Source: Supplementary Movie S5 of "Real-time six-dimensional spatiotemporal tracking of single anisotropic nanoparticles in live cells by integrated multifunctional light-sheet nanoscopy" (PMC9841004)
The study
The authors build a light-sheet microscope that follows the position, speed and rotation of single tiny gold nanorods in living cells, and use it on bare and fucoidan-coated rods at different membrane regions.

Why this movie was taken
It tracks one fucoidan-coated nanorod (5 nm × 15 nm) at the attaching (coverslip) side of a live human A549 lung cancer cell, under normal conditions (no dynasore, the endocytosis inhibitor used in other movies). Left: scattered light, not fluorescence; red, CH1, longitudinal plasmon (LSPR, 698 nm p-polarized light sheet); green, CH2, transverse plasmon (TSPR, 532 nm s-polarized). Brightness in each channel depends on rod orientation. Right: intensity (RSI, a.u., 0 to 1) against time for each channel, axis 0 to about 155 s. White arrows point to the spot in the first frame. The cell outline is not shown. Scale bar 1 µm.

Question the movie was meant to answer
How does a single coated nanorod move and rotate over time at the attaching side of the cell, and does it enter the cell?

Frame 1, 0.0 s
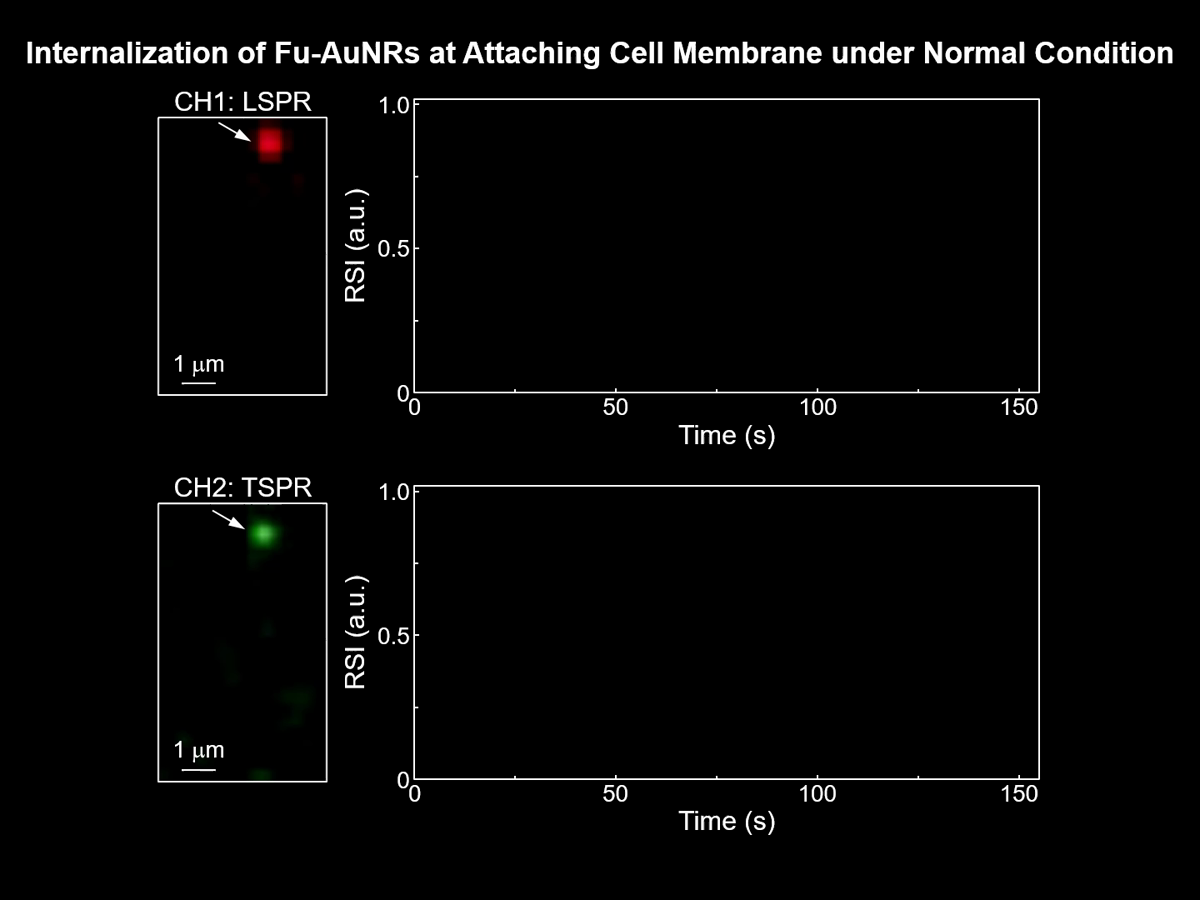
The system is the ventral membrane of a living A549 lung cancer cell, the face pressed against the coverslip, with one fucoidan-coated gold nanorod as its cargo. This membrane lies over a narrow fluid cleft, held by integrin adhesions and backed by cortical actin. Fucoidan is a sulfated seaweed polysaccharide. In other cells it binds scavenger receptors and selectins, but which receptor acts here is unknown.

A bound rod would be expected to drift with its receptors and wobble on its tethers. If a clathrin-coated pit or caveola captures it, the membrane wraps around it and dynamin cuts the neck, freeing a vesicle that motors may carry along the cytoskeleton. With no dynasore present, dynamin can work, so the movie asks whether this rod moves from membrane-bound motion to entry. The two plasmon signals follow its tumbling, since each depends on how the rod's long or short axis lies relative to the polarized light.

At the start, the rod scatters clearly in both channels at matching positions, so neither axis is fully hidden. The spot is blurred by diffraction and far larger than the rod. The intensity traces are still empty and the membrane is unlabelled, so this frame cannot show whether the rod is in the cleft, bound or already inside.

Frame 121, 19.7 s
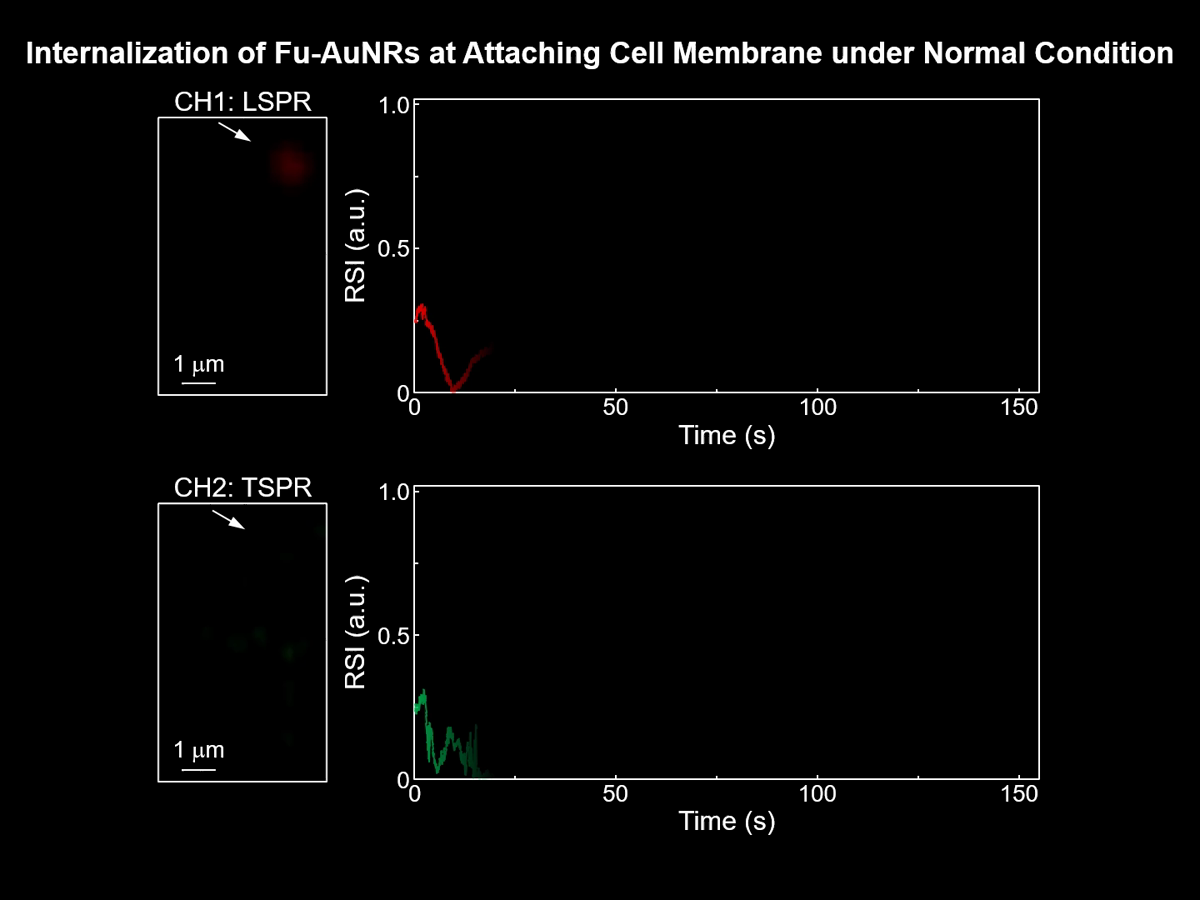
The rod is most likely held by the cell's ventral surface, creeping and turning slowly rather than floating in the cleft. It shifts about 0.8–0.9 µm, mostly in one direction. A free rod this small would diffuse many micrometres in 20 s and tumble far too fast to give swings lasting seconds. The drift, about 0.04 µm/s, is slower than typical motor transport (around 0.5–1 µm/s) but close to that of beads carried on the surface of fibroblasts by flowing actin (about 0.05 µm/s; PMC5299216), so a pull from cortical actin or receptor-linked diffusion are plausible guesses.

Both signals fade at first, from about 0.3, then part ways. Near 10 s the longitudinal signal almost vanishes while the transverse one returns to 0.1–0.17, although patches elsewhere in the field are then as bright; by 19.7 s the longitudinal signal has partly recovered and the transverse one is lost in background. This exchange points to reorientation rather than loss of the rod. The slowness matters: in other cells, nanorods newly bound to the membrane flicker with fast rotation and turn only slowly once enclosed in a clathrin pit (PMC5638882). A single floppy tether is therefore unlikely; several contacts, or a membrane already curving round the rod, fit better. The early shared dimming could also include movement in depth, as the later, broader spot hints. None of this shows entry.

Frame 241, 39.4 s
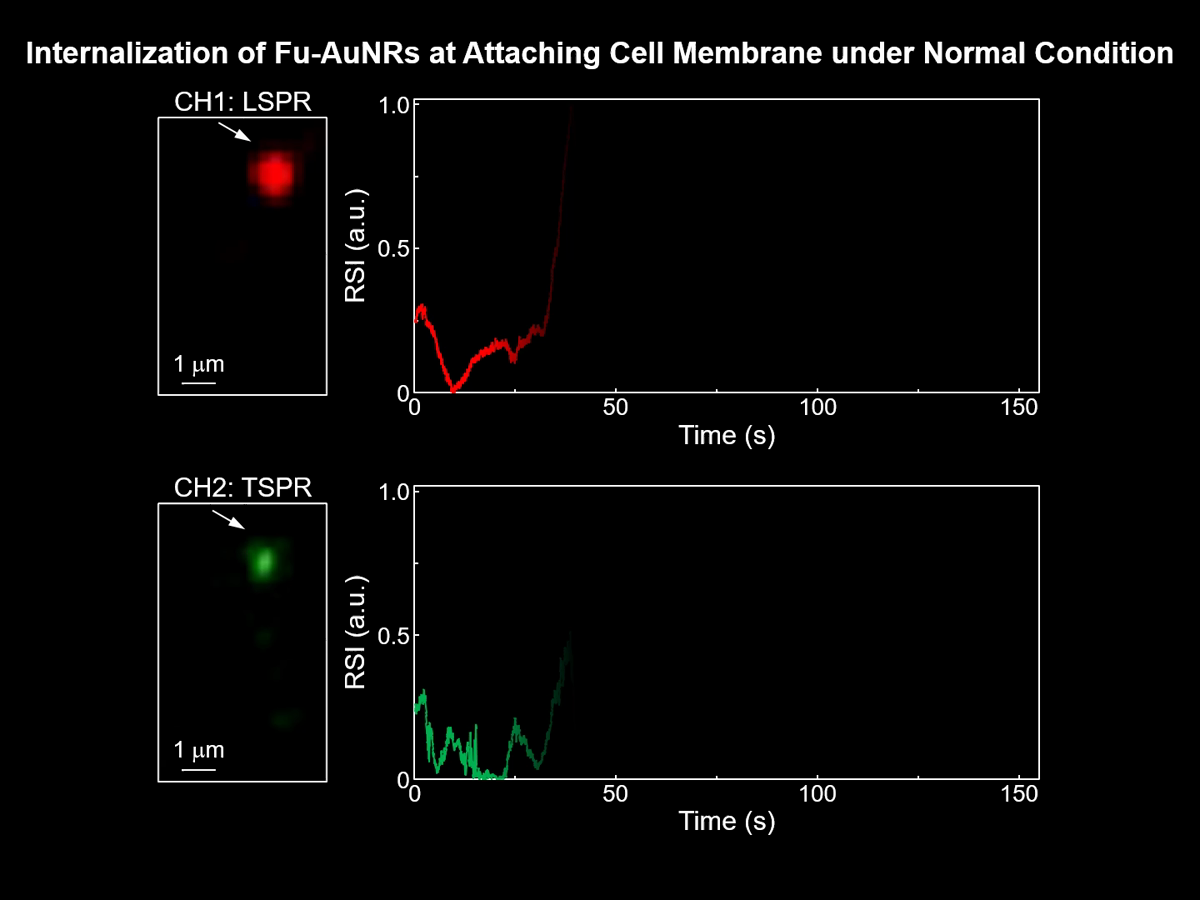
The rod stays on the ventral side but enters a different state. It keeps turning until about 30 s, then within about 7 s both plasmon signals climb together, the longitudinal from about 0.2 to near 1 and the transverse from below 0.1 to about 0.5. Earlier it had still been trading signals: near 25 s the transverse one returned while the longitudinal one dipped.

A shared rise can come from rotation alone. Because the two sheets are polarized at right angles, a rod whose long axis swings toward the p direction should brighten in both, so the earlier shared dimming need not include depth movement. A shift into better focus could add to it.

The rod also drifts back about half a micrometre, so its earlier drift was not sustained directed transport. Tightening or rearranging receptor tethers, or a membrane bending around it, could cause the turn, but both are guesses: nothing here shows wrapping, scission or entry.

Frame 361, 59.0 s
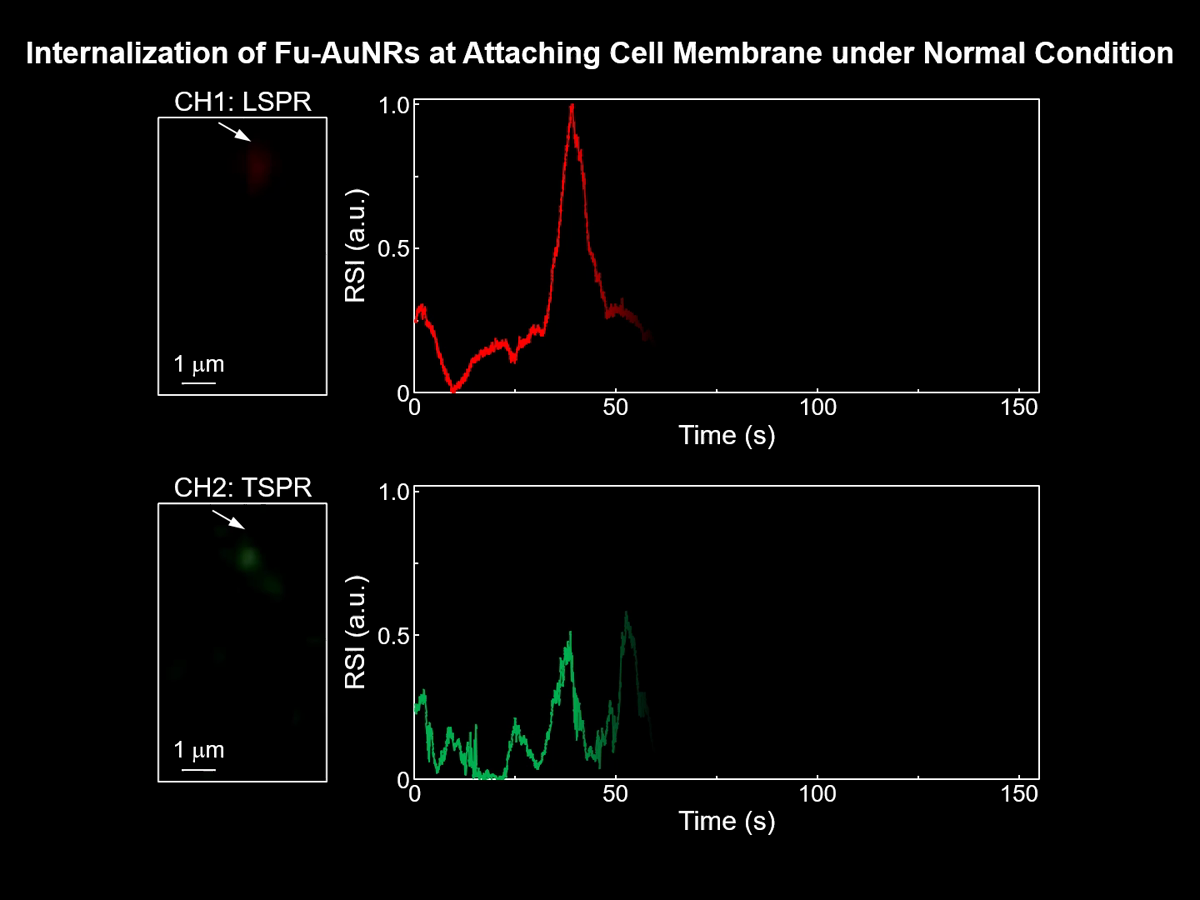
The rod is still turning on the ventral side, and its bright alignment at 39 s proves only a passing pose. The longitudinal signal falls from 1 to about 0.3 by 48 s. The transverse one drops faster, to about 0.1, then climbs alone to nearly 0.6 at 53 s while the longitudinal one stays flat. The rod's long axis therefore probably turns through more than one angle, pivoting as well as tilting. My earlier "different state" was too strong, since the cell did not hold that orientation.

The rod stays near one place until about 52 s, then sets off and has shifted roughly 0.3–0.6 µm by 59 s as both signals dim. Turning in place before that suits a local anchor, perhaps a few receptors or a forming pit; the later shift means that the anchor moved or gave way. The late dimming could be rotation or movement in depth. There is still no sustained run or lasting change in rotation to indicate entry.

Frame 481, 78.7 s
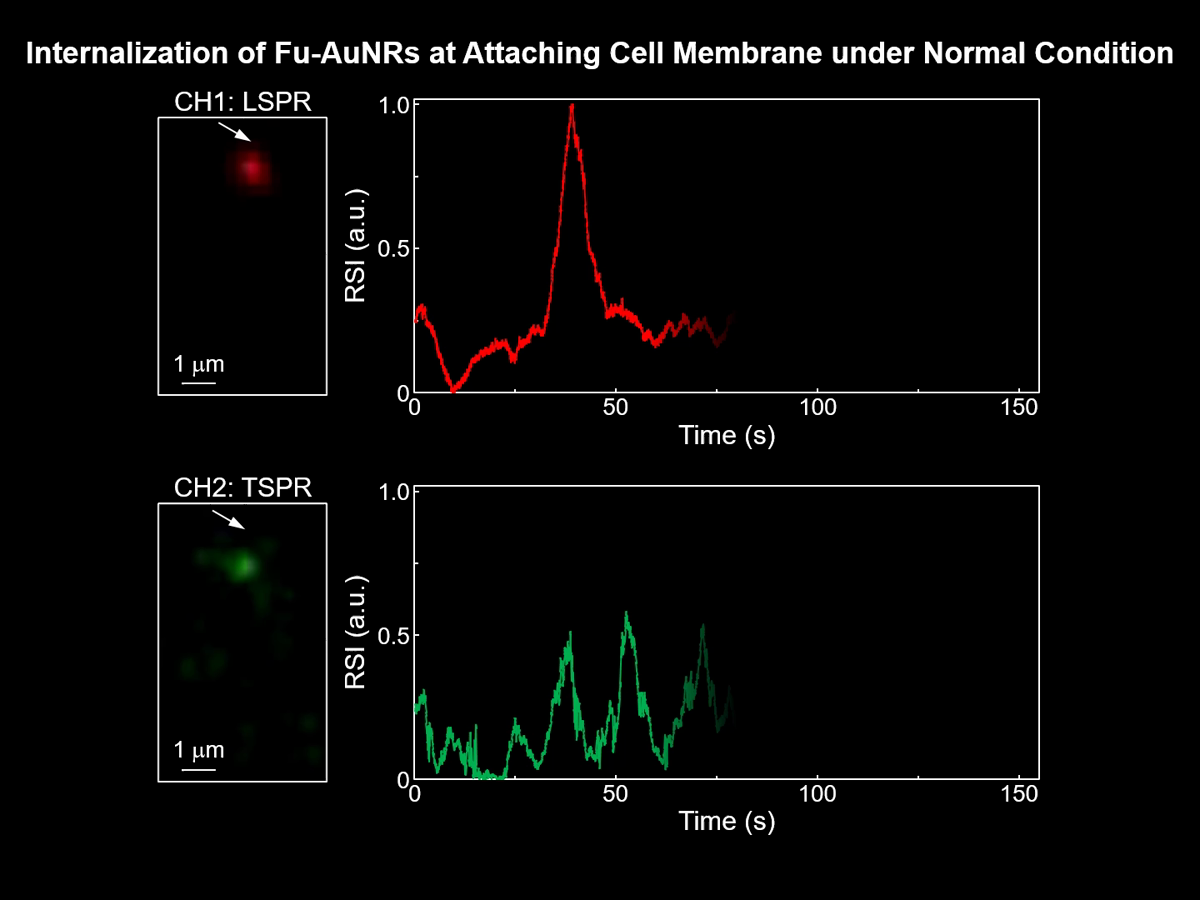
The ventral membrane lets the rod drift a little further and then keeps it in a small area, while the rod goes on turning slowly. The drift that began near 52 s continues to about 65 s, adding up to 0.5 µm, and then partly reverses, so the rod ends close to where it was at 59 s. This is looser than a fixed anchor: the range is only modestly smaller than in the first 20 s. Meanwhile the transverse signal falls to about 0.05 near 62 s, climbs over 10 s to about 0.5 at 72 s, drops to about 0.2 within 3–4 s and starts to recover. The longitudinal signal only ripples between about 0.17 and 0.27.

Such unequal changes favour rotation over movement in depth, which should dim both channels together. The recovery also makes a lasting departure in depth at 59 s unlikely. Multiple receptor contacts, a cortical actin corral or a coated pit could each restrain the rod this way. In other cells, nanorods in clathrin pits spend tens of seconds in slow, directed orientation changes (PMC5638882), so the slow turning makes a pit plausible; but without a coat marker, or a change from fast to slow rotation, it does not show wrapping or entry.

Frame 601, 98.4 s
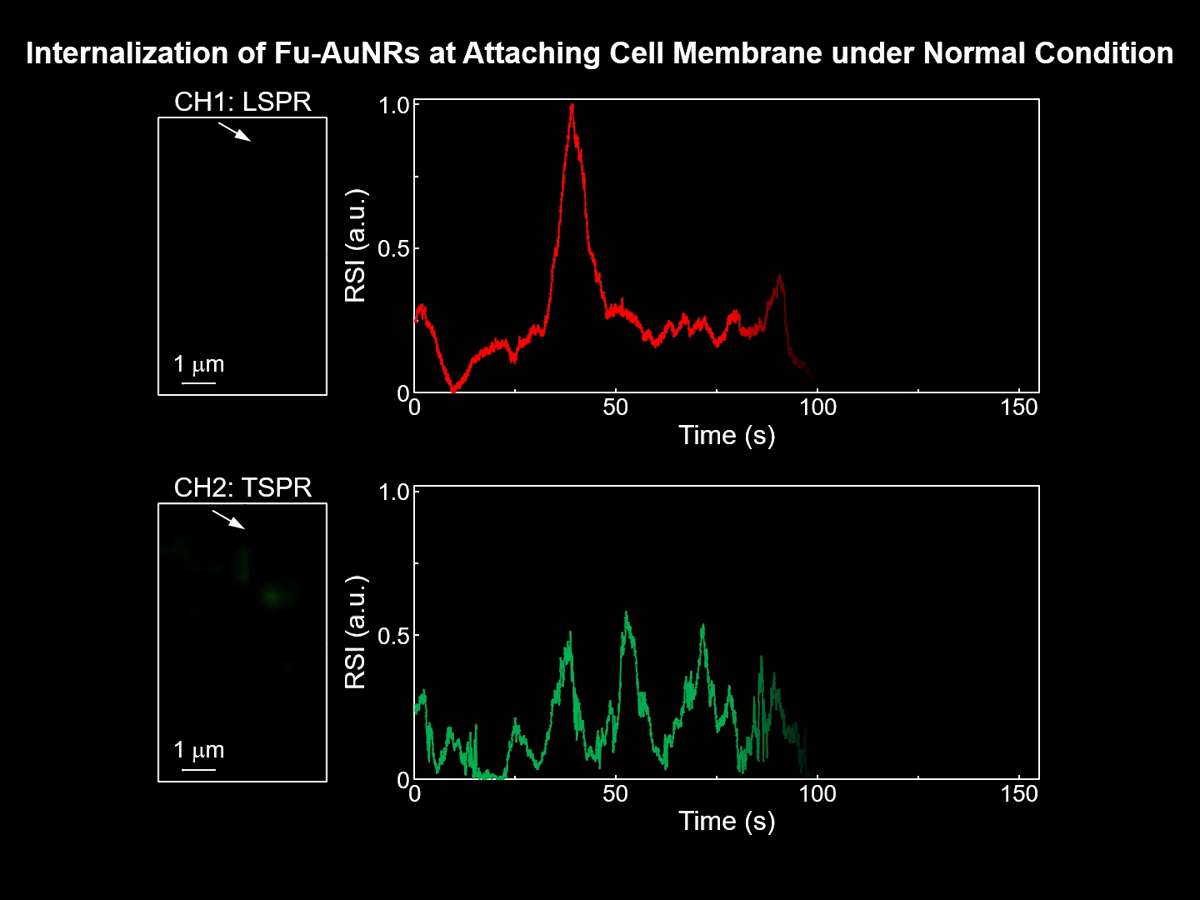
The ventral membrane's hold on the rod seems to loosen or rearrange, and the rod then nearly disappears from both channels. The transverse signal drops almost to zero near 81 s, then jumps between about 0.05 and 0.43 within seconds, faster than its earlier 10 s swings, suggesting a quicker wobble, although noise may add to it. The longitudinal signal rises separately to about 0.4 near 91 s, then falls below 0.1 by 98 s while the transverse one fades.

Before this fade the rod creeps about 0.8 µm, so whatever restrained it at 60–79 s was itself moving or was only temporary. From about 90 s a second, weaker transverse scatterer is visible about 1 µm from the rod, while the rod itself is still bright. It is this neighbour, probably a vesicle, an adhesion or another particle, that outlasts the rod and supplies most of the light left at 98.4 s, so it should not be read as the rod having jumped. Only a trace of light remains at the rod's own last site.

A shared fade fits inward movement out of focus, perhaps in a budding vesicle, but also tilting or detachment. The longitudinal signal recovered from its 10 s minimum, so this loss alone does not show entry.

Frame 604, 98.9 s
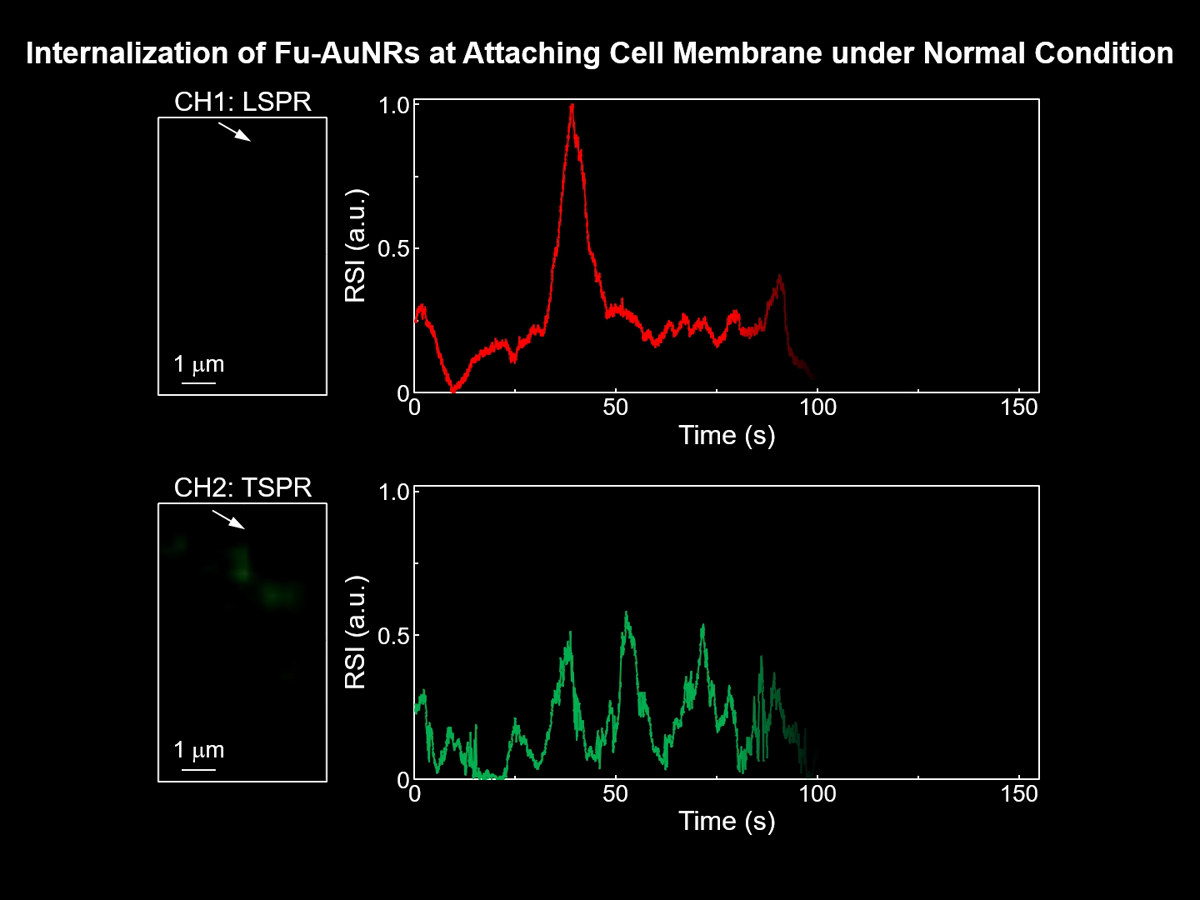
The cell shows no clear new step in handling the rod over this half second, but the rod probably has not left. The longitudinal signal is still falling slowly to about 0.05 with no spot visible in that channel, while the transverse trace stays near zero. The faint transverse light at the rod's own last site starts to strengthen, by about half, and faster than the neighbouring scatterer about 1.1 µm away, which gains about a quarter.

One rod cannot occupy both patches, so the neighbour's light comes from something else, and the changing balance between the patches should not be read as a jump along the membrane. Because the rest of the field also brightens a little, part of the rise may be background, but the larger gain at the rod's site is what a dim rod starting to turn back would give.

A rod tilted into a dim pose is therefore slightly favoured. A rod carried partly out of focus in a bud, or released into the cleft, is not excluded by half a second of near darkness; a lasting loss or a return would say more.

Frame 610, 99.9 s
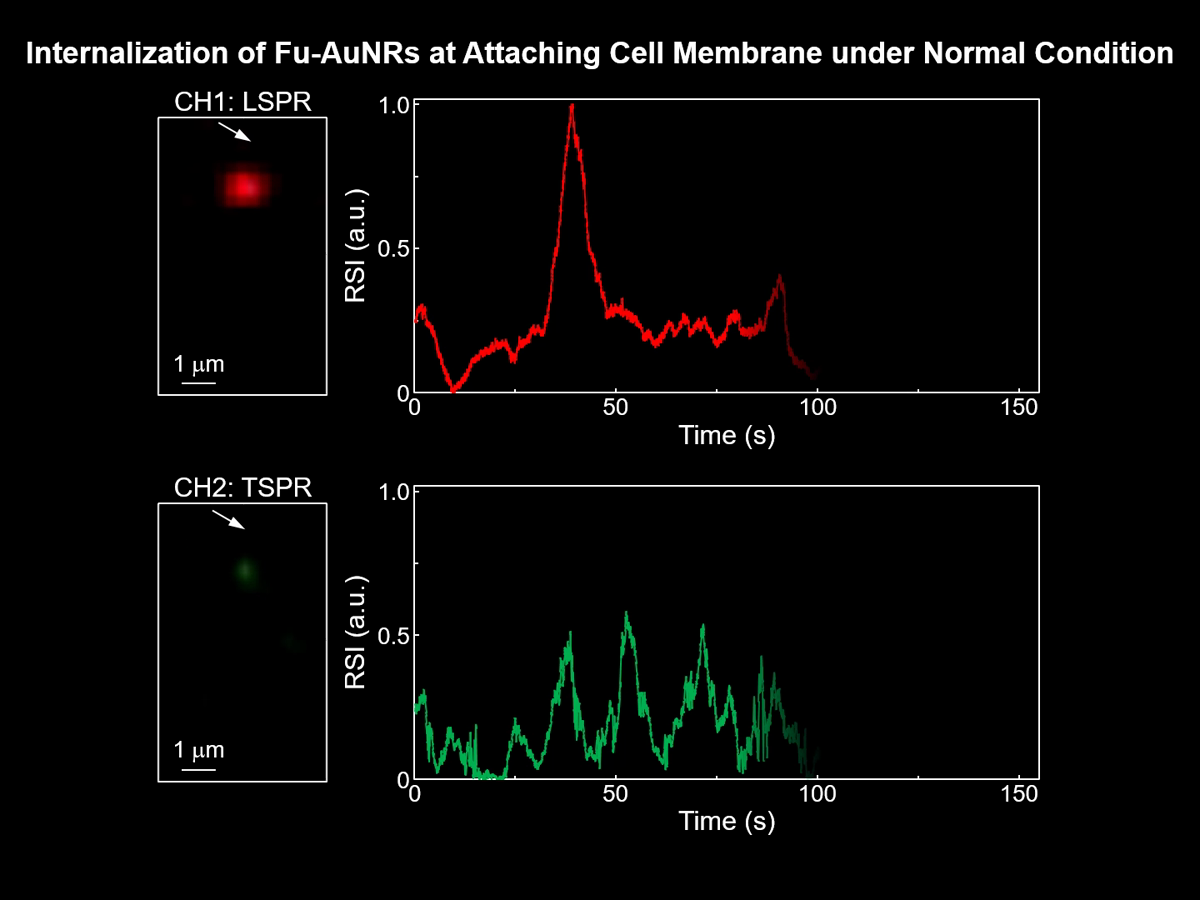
The ventral membrane still holds the rod: its transverse spot is where it was in the last second, within about 0.1 µm, and has about the same brightness, and a longitudinal spot now matches it in position. That continuity is expected of one bound particle that had tilted into a dim pose, and it weakens detachment and lasting loss in depth. The doubt I had at 98.4 s, that the rod might have gone, was too strong.

The sudden bright longitudinal spot is not a sudden turn, however. It comes on in a single step, while the longitudinal trace stays at its minimum of about 0.05, and in the same step the neighbouring scatterer and the rest of the transverse background vanish although the rod's transverse light does not change. A cell cannot do all this at once in a third of a second, so the images were most likely cut or rescaled here. I would therefore take the rod's presence from this frame, but no rotation time, and no disappearance of the neighbour. Nothing here shows wrapping, scission or entry.

